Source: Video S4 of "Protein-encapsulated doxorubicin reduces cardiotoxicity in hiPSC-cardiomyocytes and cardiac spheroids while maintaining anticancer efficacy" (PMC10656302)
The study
The authors compare standard unformulated doxorubicin (UF DOX), a chemotherapy drug, with SPEDOX-6, in which several doxorubicin molecules are encapsulated in one human serum albumin protein, in human iPSC-derived heart cells and cancer cells.

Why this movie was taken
To look at 3D cardiac spheroids of 20,000 cells, made of cardiomyocytes (CMs), endothelial cells (ECs) and cardiac fibroblasts (CFs) at 8:1:1, after DMSO (control), UF DOX or SPEDOX-6. It is a series of clips with title cards. One set uses ACTN2-GFP CMs (green, sarcomere Z lines), Tubulin-RFP ECs (red) and unlabelled CFs. Another uses WTC-GCaMP CMs (green, brighter when calcium rises). The final frame is a greyscale view labelled GCaMP-GFP (CM), SPEDOX-6, 5 µM UF DOX equivalent, 72 hr. Methods give 15 frames per second, 10-20 s per region, and 10× or 20× imaging for spheroids; playback speed is not stated. No scale bar is visible in the two frames checked.

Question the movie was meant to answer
How do spheroid contraction and cardiomyocyte calcium signals compare between the three treatments?

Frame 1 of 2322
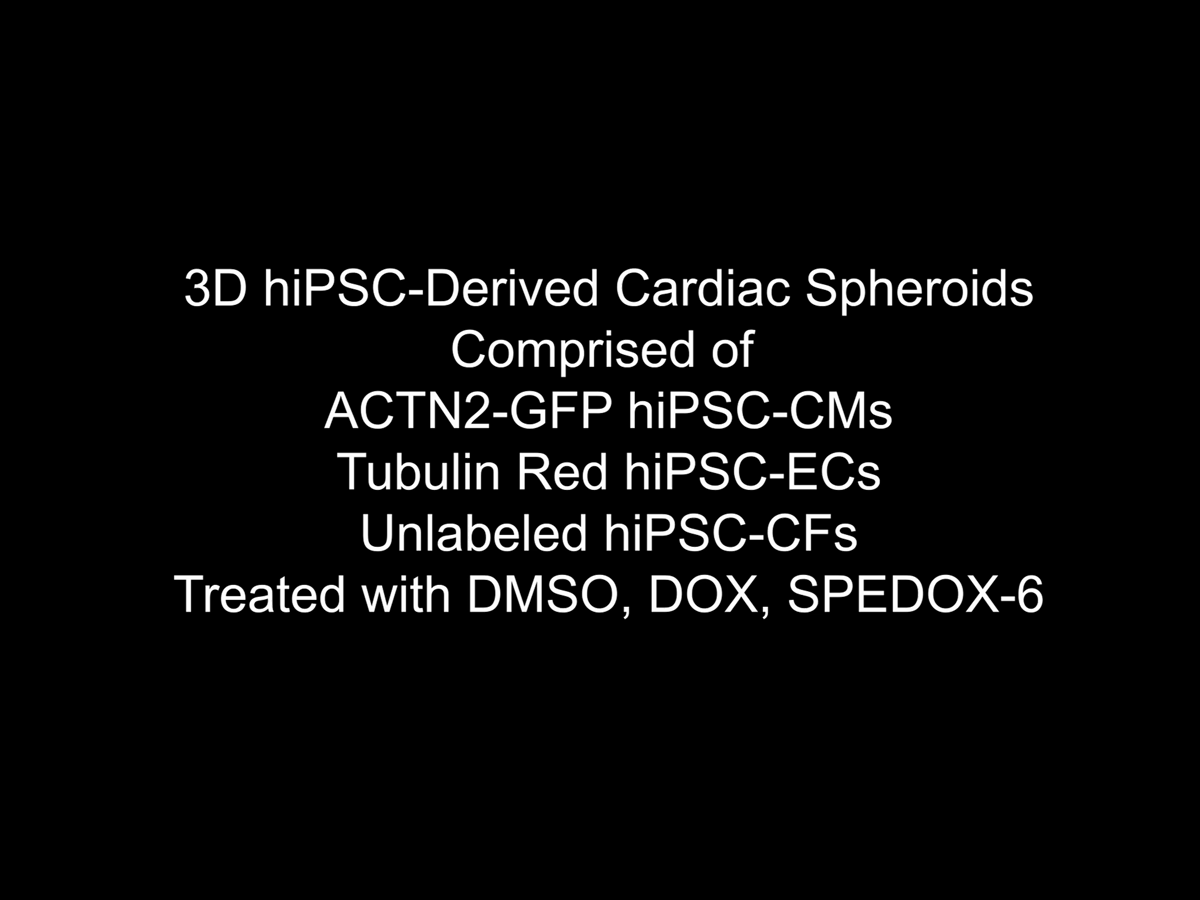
The system is a small ball of human heart tissue, about 20,000 iPSC-derived cells, eight cardiomyocytes for every endothelial cell and cardiac fibroblast. Cardiomyocytes generate the beat. From other work, an action potential spreads between them through gap junctions, calcium enters through L-type channels and triggers more release from the sarcoplasmic reticulum, and calcium binding to troponin lets myosin pull actin. Actin is anchored at Z lines by alpha-actinin-2, the protein tagged in ACTN2-GFP, so that signal should move with contraction but does not itself report calcium; GCaMP cardiomyocytes serve that purpose later. Endothelial cells, marked by tubulin-RFP, and unlabelled fibroblasts supply paracrine signals, matrix and mechanical support.

The experiment probes how doxorubicin disturbs this coupling. In other cardiac models the drug poisons topoisomerase IIβ, damages mitochondria, raises oxidative stress, and disrupts calcium handling and sarcomeres. Packaging it in albumin, as SPEDOX-6, could change how much drug reaches each cell and how fast. Doxorubicin also fluoresces orange-red, so the tubulin-RFP channel may need caution in treated spheroids.

No tissue is visible yet: this title card only names the cells and the DMSO, DOX and SPEDOX-6 treatments, so beating, structure and viability remain unknown.

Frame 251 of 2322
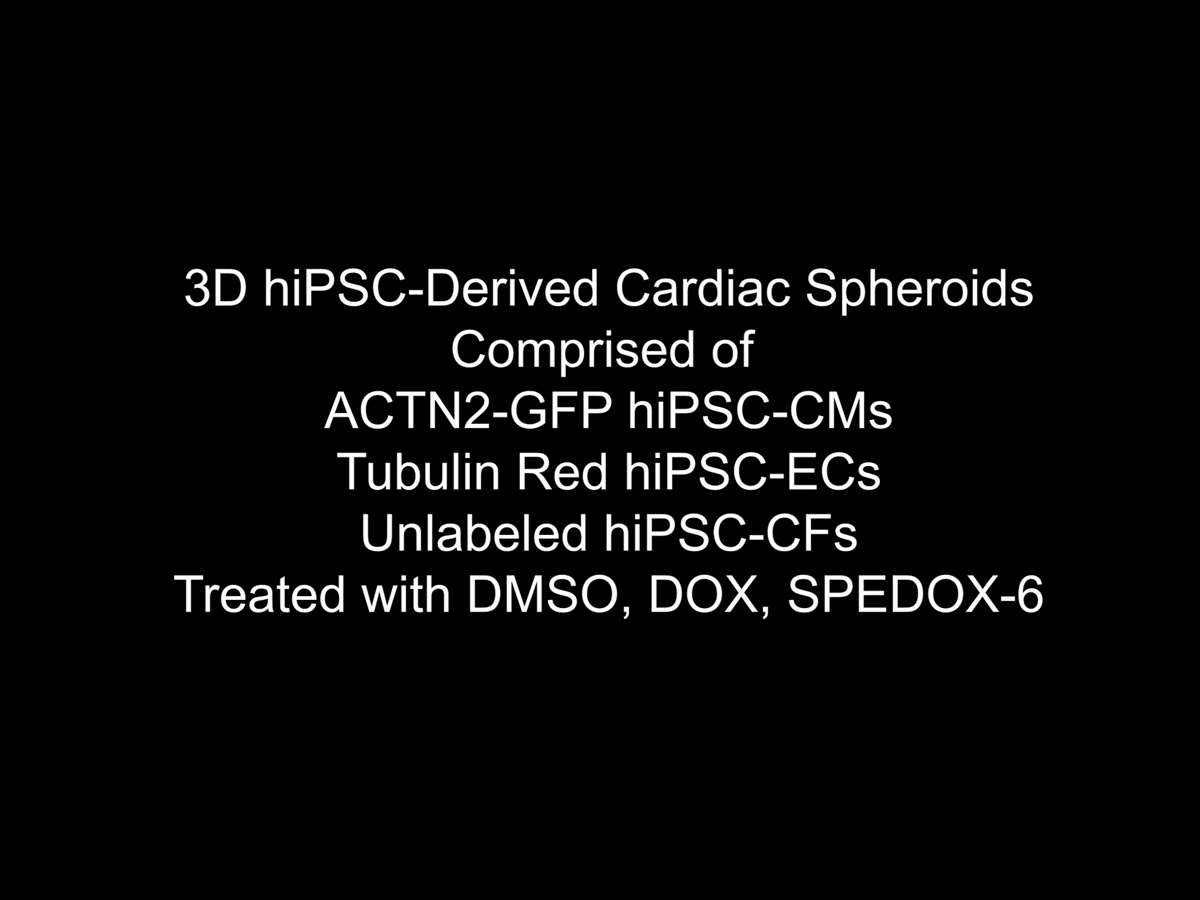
The spheroids are still not in view: the same title card is up at both time points, so these two frames say nothing about beating, sarcomere organisation, endothelial survival or drug response. The lack of change belongs to the card and cannot be read as a quiet or arrested tissue.

The labelling it names does limit what the coming clips can show. ACTN2-GFP will reveal whether cardiomyocytes shorten and, if magnification allows, whether their Z lines stay ordered, while tubulin-RFP will show whether endothelial cells persist among them. Fibroblasts carry no label, so any loss of them could only be inferred. A treated spheroid that fails to move could have lost excitation, calcium release, the contractile machinery or the cells themselves; the ACTN2 signal alone would not separate the first two, which is why the GCaMP set matters.

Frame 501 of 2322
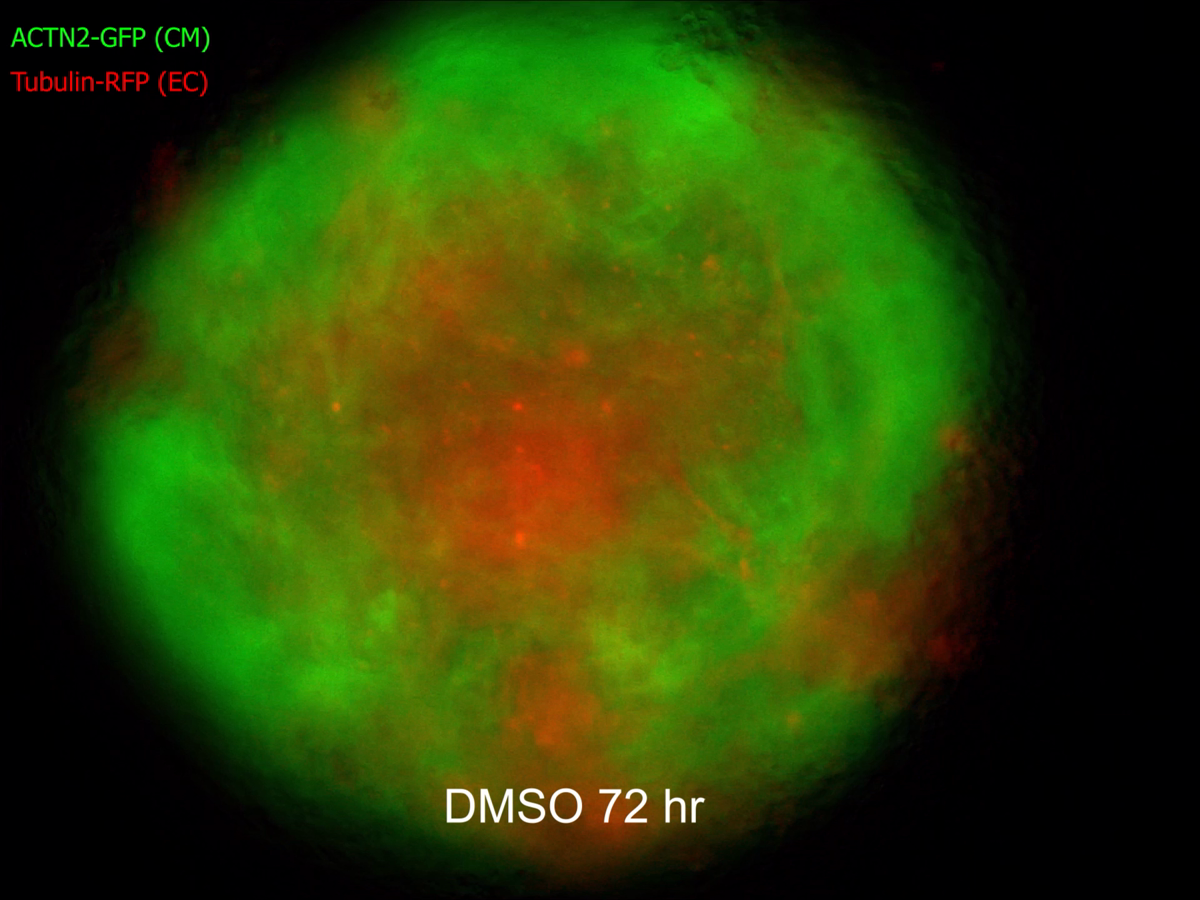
The control spheroid is beating: after 72 hours in DMSO its cardiomyocytes contract rhythmically about every 34 frames, some seven or eight times in this clip, or roughly once per 2.3 seconds if playback keeps the 15 frames per second of acquisition. Each beat draws ACTN2-GFP-rich tissue inward from the edge, with most regions moving by about half a percent of the spheroid's width or less, then relaxes more slowly than it shortened. Neighbouring regions move together but by different amounts and in different directions, so this is tissue deformation and not stage movement. Such regularity suggests coupled cells following one pacemaker; the individual movements are small enough to be missed in a few widely spaced views.

The spheroid is compact and both labelled cell types persist. ACTN2-GFP cardiomyocytes dominate the periphery, while tubulin-RFP signal is strongest centrally and in patches at the edge, with a few thin strands that are probably elongated endothelial cells or their processes. This may reflect sorting by adhesion during assembly, although thick tissue blurs and attenuates GFP more than RFP, so the cardiomyocyte-poor core may be partly optical. Individual Z lines are not resolved. With no doxorubicin present, the central signal cannot be drug, though autofluorescent dying cells could contribute.

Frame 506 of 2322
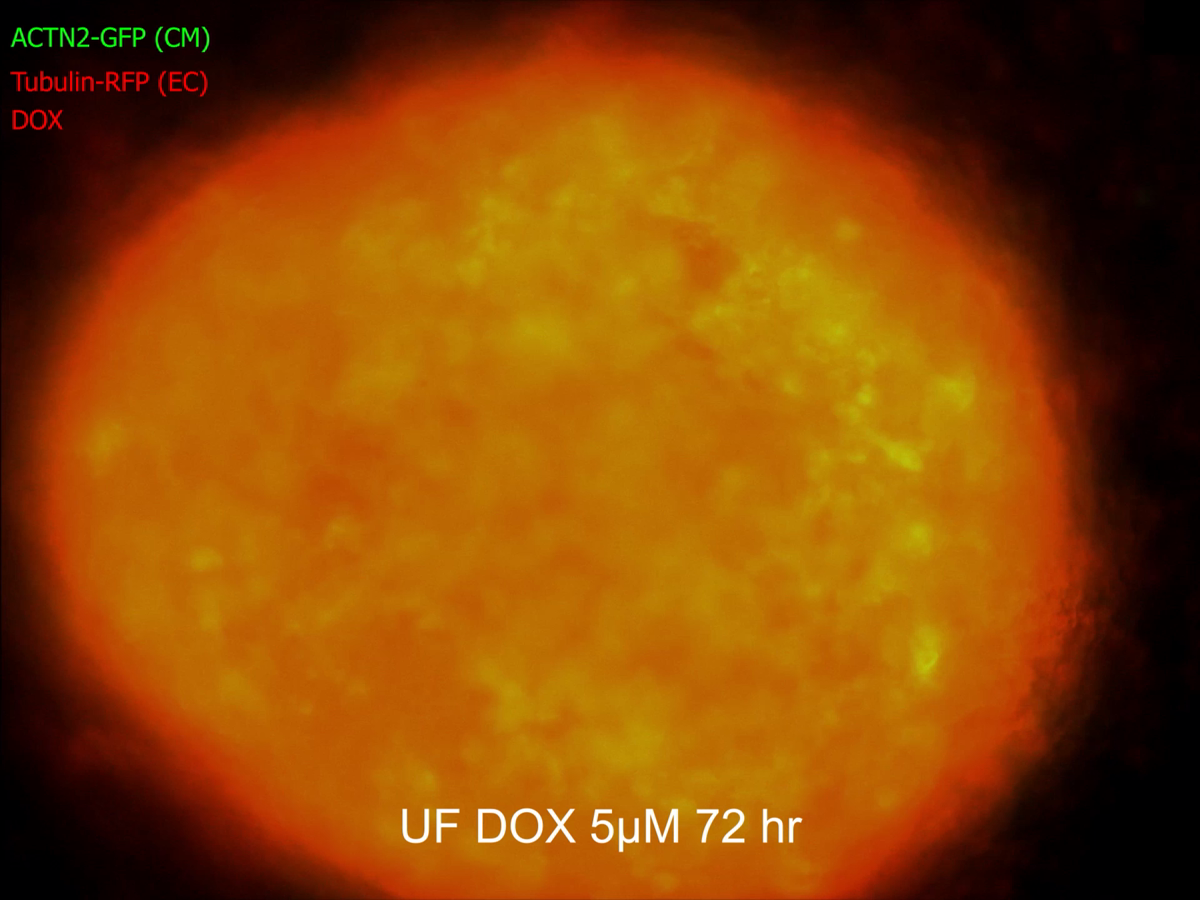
The movie has cut to a different spheroid, held for 72 hours in 5 µM unformulated doxorubicin, so the contrast with DMSO compares two tissues and is not a change within one. The cells here carry a strong signal in the channel shared by tubulin-RFP and doxorubicin, right out to the rim, unlike the patchy endothelial pattern in the control. Much of this is probably retained drug; in other cells doxorubicin binds nuclear DNA and collects in acidic lysosomes. Because the signal sits at a flat display ceiling over most of the spheroid, it cannot show whether drug reached the centre evenly or only loaded cells nearer the surface. It also masks the endothelial cells, so their survival cannot be judged.

The cardiomyocytes here lack the broad ACTN2-GFP band of the control periphery: GFP in the outermost tissue is only about a quarter to a half of its interior level, against roughly half to nearly nine tenths in the control. What remains is mottled, with bright clumps beneath the GFP-poor rim. This fits sarcomere breakdown or cardiomyocyte death in the most exposed layers, though doxorubicin bleed-through, autofluorescence of dying cells or different exposure could contribute. The tissue still holds together as a mass, but that does not show viability. Too few frames have passed to judge beating.

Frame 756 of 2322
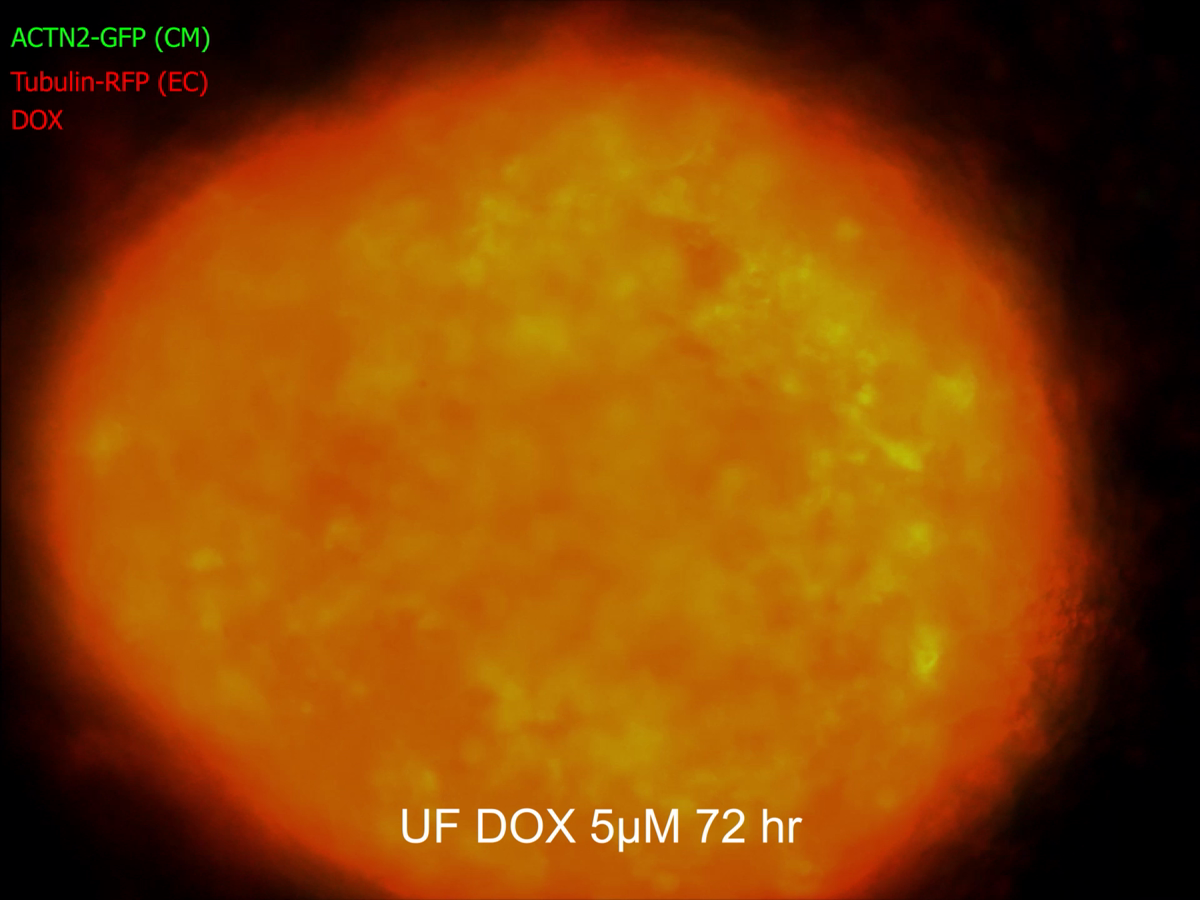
The cardiomyocytes of the unformulated-doxorubicin spheroid do not contract in this clip. Its ACTN2-GFP clumps keep their spacing and its rim holds position throughout about 250 frames, a span in which the control spheroid beat seven or eight times. The same kind of movement analysis that followed every control beat finds here only scatter, with no coordinated inward pull and no repeating pattern. The bright clumps are good landmarks, so a control-like beat would have shown. Arrest is therefore likely after 72 hours at 5 µM, through cell death, failed calcium release, energy loss or sarcomere breakdown, and ACTN2 cannot say which. Very weak movement, motion along the viewing axis, or beats rarer than the clip is long remain possible, and this is one spheroid.

The GFP-poor rim also stays steady, so no further cell loss is detectable on this short timescale and the injury was established earlier. The doxorubicin/tubulin-RFP signal barely changes either, but because it sits at its display ceiling it could hide further drug entry.

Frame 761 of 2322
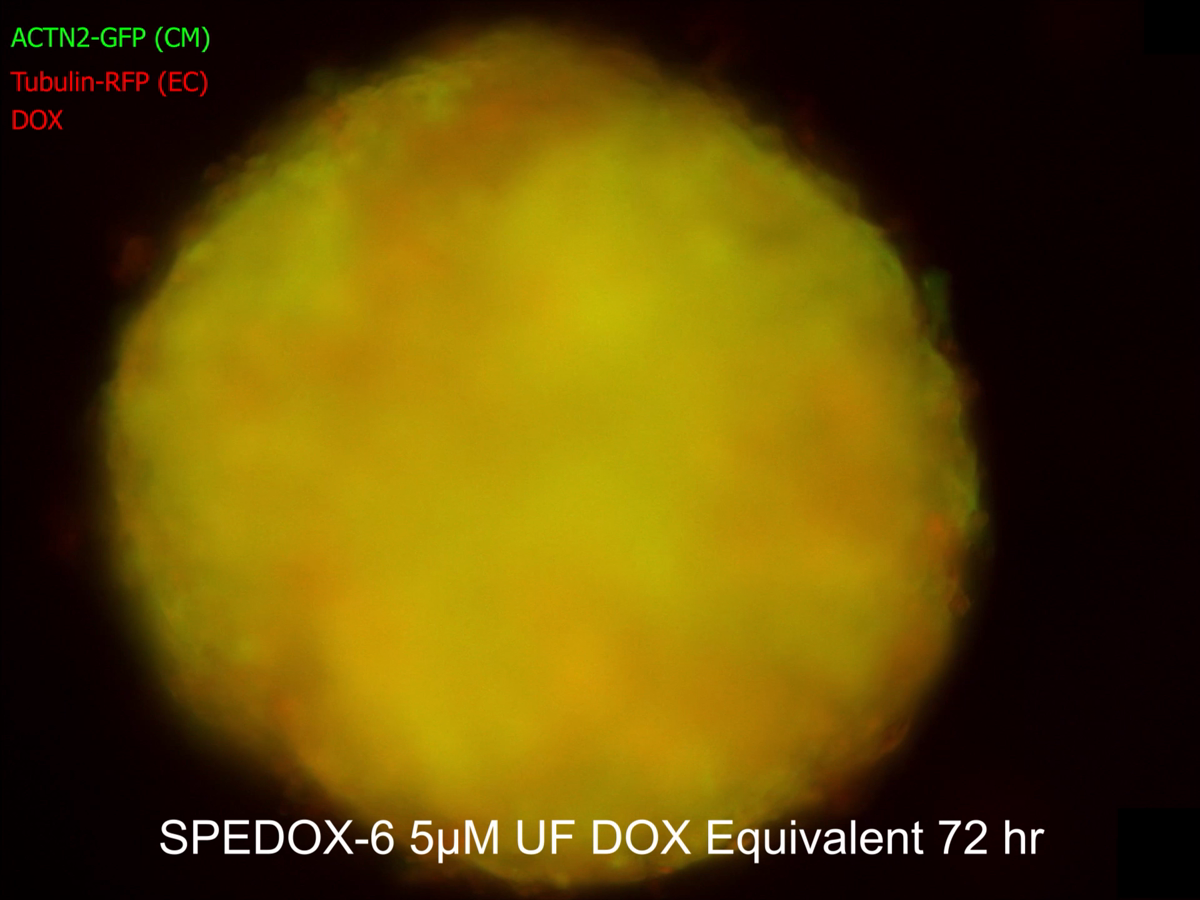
The movie has cut to a third spheroid, given 72 hours of SPEDOX-6 at the same doxorubicin equivalent. GFP-channel signal extends across its tissue and out to the surface, where some GFP-positive cells border the rim, which suggests that outer cardiomyocytes retain ACTN2. The unformulated-drug spheroid instead had a GFP-poor rim dominated by the doxorubicin/tubulin-RFP channel. Here that channel is weaker relative to GFP, yet it overlaps GFP through most of the spheroid, and the two patterns match closely even in fine detail. Doxorubicin may therefore be widespread here too, and some of the apparent ACTN2-GFP could be drug fluorescence leaking into the GFP channel, or both could share the same out-of-focus blur.

One reading is that albumin packaging slows doxorubicin release or entry, sparing the exposed outer cardiomyocytes. However, closely packed doxorubicin is often quenched, so dimmer fluorescence need not mean less drug, and exposure may differ between clips. The interior is smooth and out of focus, so the absence of bright ACTN2 clumps does not show intact sarcomeres. Signal retention is not function either: too few frames have passed to judge beating.

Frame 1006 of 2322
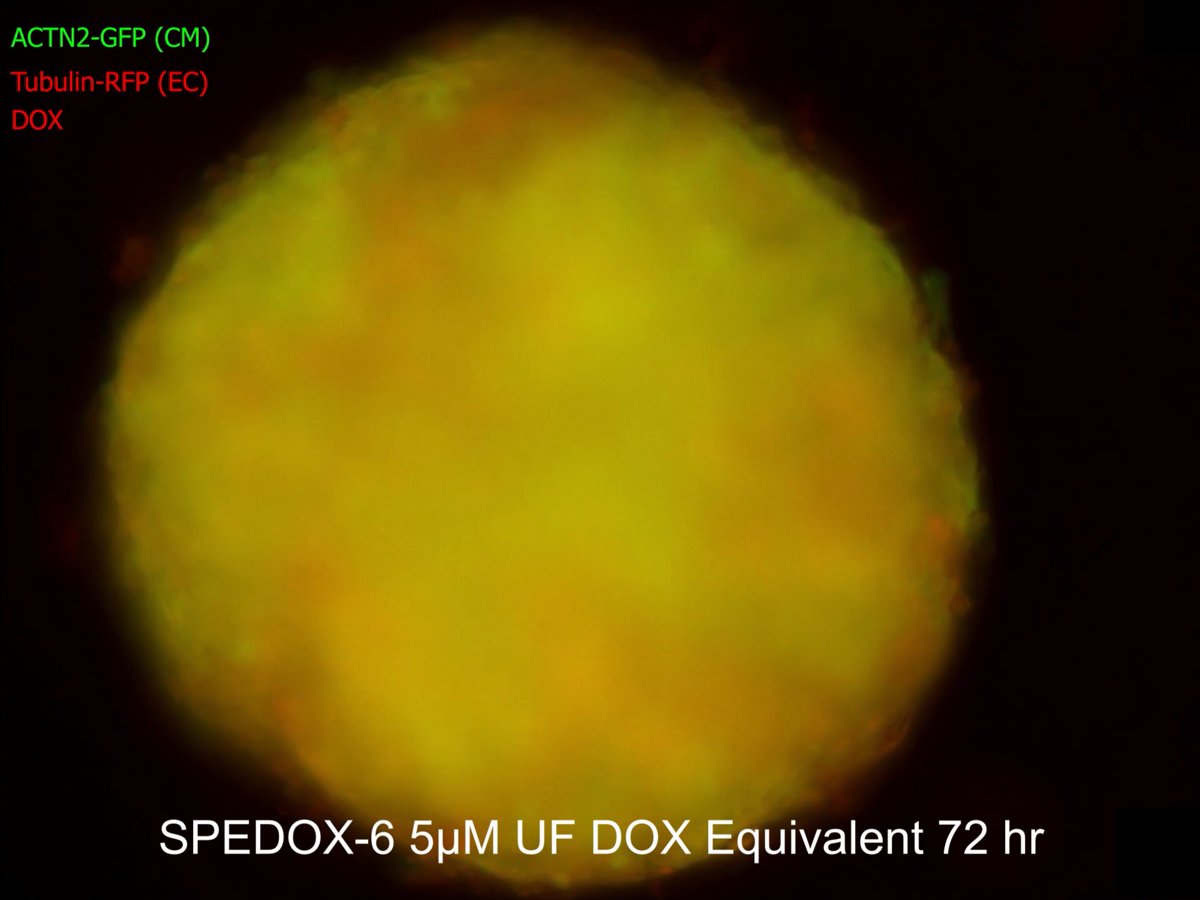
The cardiomyocytes of the SPEDOX-6 spheroid are alive and contractile: the tissue beats twice, starting near frames 830 and 935. Each time many regions shift together within about eight frames and then relax over roughly 20, the quick-shortening, slower-relaxing course of the control beat. Regions near one side move most and the middle least, so the tissue deforms unevenly and is not simply carried by the stage. The second beat is about six tenths the size of the first, perhaps from incomplete recovery or a change in calcium release, although two beats cannot establish a trend.

The beats lie about 104 frames apart, roughly 7 seconds if playback matches acquisition, some three times the control's 34-frame interval, and regional movement is somewhat smaller. In these ACTN2 spheroids the control therefore contracts most often, SPEDOX-6 contracts less often, and unformulated doxorubicin shows no beat. Slower pacemaking in drug-exposed cardiomyocytes could explain the rate, but spheroids may also differ without drug.

Both fluorescent signals keep their pattern and dim by only about 3%, which bleaching could explain, so no drug redistribution or cell loss is evident on this short timescale.

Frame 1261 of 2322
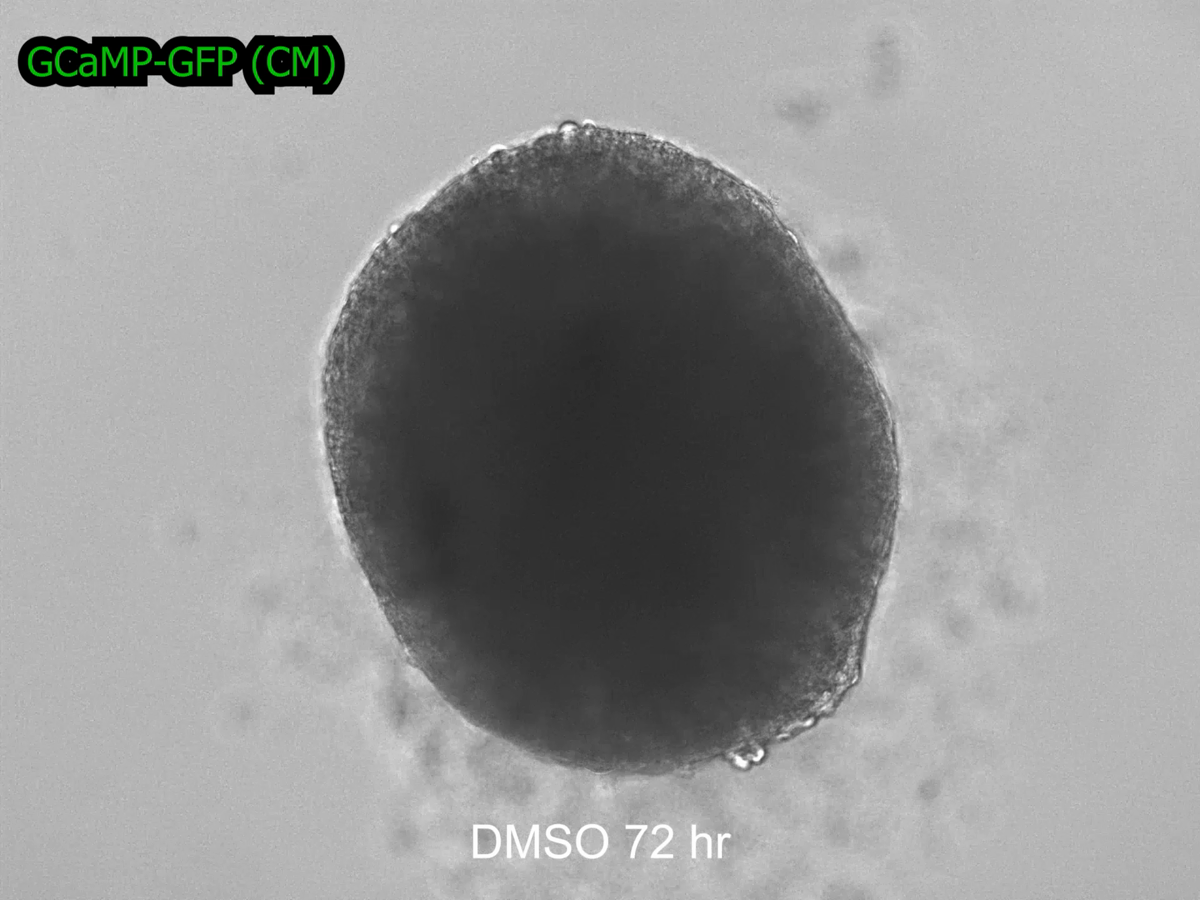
After 72 hours in DMSO, the cardiomyocytes, endothelial cells and fibroblasts of this new control spheroid remain bound into one compact tissue, with a nearly continuous, smooth border and only a few rounded, refractile cells at the surface. Cell-cell adhesion and matrix probably maintain that border. The rounded cells, and the blurred material around the spheroid, may be dead or poorly incorporated cells, so some shedding may be normal without drug and should not by itself be called doxorubicin toxicity in the next clips.

The dark core mainly reflects thick tissue blocking transmitted light. In other large spheroids, limited oxygen diffusion stresses the centre, but this view cannot show whether that is happening here.

The cardiomyocytes carry GCaMP, but contrast here comes from transmitted light and no calcium signal is distinguishable. My expectation that this set would separate lost excitation from failed calcium release was too strong: GCaMP alone cannot do that, and this view cannot yet report calcium. One moment of this spheroid also cannot reveal beating.

